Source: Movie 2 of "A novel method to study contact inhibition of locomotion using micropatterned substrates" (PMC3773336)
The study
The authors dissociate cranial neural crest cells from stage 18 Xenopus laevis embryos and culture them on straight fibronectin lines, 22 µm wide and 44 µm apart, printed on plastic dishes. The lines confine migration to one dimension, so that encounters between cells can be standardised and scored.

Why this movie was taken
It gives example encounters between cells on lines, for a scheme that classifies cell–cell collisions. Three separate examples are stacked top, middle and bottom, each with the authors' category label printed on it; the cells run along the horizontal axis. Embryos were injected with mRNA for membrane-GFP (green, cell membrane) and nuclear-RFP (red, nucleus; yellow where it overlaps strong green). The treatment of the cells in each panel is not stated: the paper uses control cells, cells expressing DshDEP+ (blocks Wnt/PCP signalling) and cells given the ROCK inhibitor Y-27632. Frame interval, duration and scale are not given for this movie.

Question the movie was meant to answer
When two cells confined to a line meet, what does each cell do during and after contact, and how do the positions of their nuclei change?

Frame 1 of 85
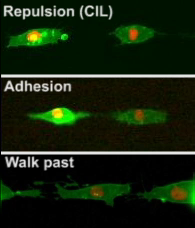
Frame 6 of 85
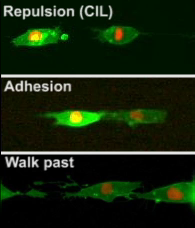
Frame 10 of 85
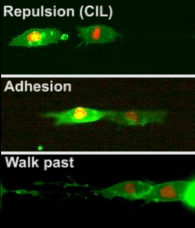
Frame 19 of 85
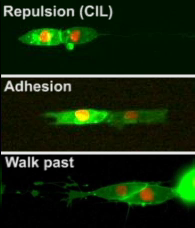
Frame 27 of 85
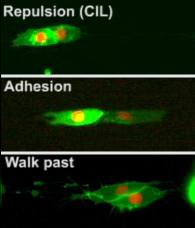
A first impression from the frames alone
The adhesion partner has a blunt, square free end that stays in one place all movie, as if it has nowhere to go. Seen: while the strong cell arrives, backs off, returns and backs off again, the partner's far end stays at almost the same position and keeps a straight, blunt edge. Its near end and nucleus do move. The notes mention that this end stays put but not what that could mean for the category. Inference: a gap or end in the printed fibronectin, or an unlabelled neighbour, could stop this cell repolarising away. The encounter would then be scored 'adhesion' partly because one escape route is closed, not because the junction is strong. Alternatively, the partner is simply non-motile and strongly anchored, or its Wnt/PCP or ROCK signalling is altered; the treatment is not stated.

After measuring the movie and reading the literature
"Adhesion" example cell has one immobile blunt end
In the movie's single example of two cells sticking together, the outer end of one cell stays put as firmly as its sides do. The movie cannot show whether the printed track ends there, an unlabelled cell blocks it, or the cell is simply anchored, nor whether this affected the outcome.

When two neural crest cells meet on a line, each is expected to build a new protrusion on its far side and walk away. In the one pair labelled 'Adhesion', the weakly labelled cell's far end does nothing. In all 20 distinct images it stays at x = 162-166 px (SD 0.86 px), as still as the cell's own long sides (0.44 and 0.78 px). Meanwhile its nucleus moves 21 px and its junction with the neighbour 24 px. The same measure finds other free ends moving by 10-37 px SD, and both outer ends in the other line movie move. Cropping and frozen frames do not explain it. The first reader's observation holds for this one cell, with a correction: the end is blunt but slanted, and was already in place, in a rounder form, before contact.

Why it stays is untested. No fibronectin label, transmitted light or treatment is given. The edge-like stillness and constant outline favour a fixed limit such as a break in the hand-printed line. Against this, one image of 20 has weak signal beyond the end, a bright body once appears further along the same rows, and cells at lane ends elsewhere usually round up and reverse. An anchored, non-retracting cell is nearly as likely, particularly if the panel is ROCK-inhibited, where adhesion was most common. An unlabelled neighbour is possible: the paper's own field view shows a bright cell ending bluntly against a barely labelled one.

That a closed exit produced the 'adhesion' outcome is less likely. The partner does not try to leave: it lengthens and its nucleus moves towards the contact (rho -0.92). The strong cell has a mobile far end and still stays. The printed adhesion example has a ragged, protrusive free end.

The source paper's four figures, text and supplement do not mention the fixed end or say how line ends and unlabelled cells were handled. The principle is known: the same laboratory showed that neural crest pairs unable to protrude outward on small patterns keep their contacts. What remains is a small caution for this assay from one cell. Viewing the fibronectin beyond this end, and comparing adhesion rates near and far from line breaks, would decide it.

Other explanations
Anchored or poorly retracting cell on open line (about 33%). For: nucleus and near side shift towards the other cell while the far end stays. The panel could be from Y-27632-treated cells, where adhesion was most common (Fig. 4d). Against: treatment not stated; an unretracted rear usually tapers (established knowledge); anchoring alone does not predict a constant slant. Untested.

Unlabelled or barely labelled neighbour (about 20%). For: Fig. 2c shows a bright cell ending bluntly against an almost unlabelled one, and another blunt-ended cell facing apparently empty line. Against: no mean signal above background beyond the edge, and the one visible junction here moves (SD 7.8 px). A fully unlabelled, motionless neighbour would be invisible.

Crop, mask or frozen frames (about 2%). Against: matched noise on both sides and movement within the same images.

Separate question: did a closed exit cause the 'adhesion' score? About 12%. The partner does not pull away and fail: it lengthens and its nucleus moves towards the contact. The strong cell has a mobile far end and still stays. The pair in Fig. 4b(ii) has a ragged, protrusive free end, so a blocked end is not needed for this outcome.

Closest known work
PMC4552721 (opened; same laboratory, 2015) is nearest. Migratory neural crest cells confined on H or disc fibronectin patterns, so that new outward protrusions are blocked, keep their contacts and show significantly less CIL, more so on smaller patterns. Same: no room to protrude outward keeps pairs together. Different: deliberate all-round confinement. What is left as new is only the possibility that one closed end arises unnoticed on a nominally open line; one cell, cause unproven.

PMC7153896 (opened): single MDA-MB-231 cells on short microlanes stop at the ends and reverse. No collisions, and they do reverse.

PMC5161303 (opened, passages only): model of this assay; sticking follows from high adhesion. Line ends were not raised in the passages read.

PMC5087690 (opened): axis correction.

PMC5988567 and PMC4509518 were seen as abstracts only.

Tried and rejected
- Crop, mask or splice at the edge: rejected by matched noise.
- Frozen panel: 85 frames reduce to 20 images, but nucleus and junction move within them.
- Faint neighbour or trail beyond the edge: no mean signal, one weak exception in 20 images (frame 31); the left-side control is little better, so the null is weak.
- Bright body near the right border as proof that the line continues: one image plus a faint glow, not decisive.
- Aligned square ends on two lines in Fig. 2c as proof of a print gap: another line has cells across that x.
- My first junction trace (73-107 px) picked gradients inside the strong cell; replaced by 84-108 px.
- First Movie 1 end tracking caught the text label; repeated with grey overlay removed.
- First row-by-row edge fit included rows outside the cell; replaced in a check.

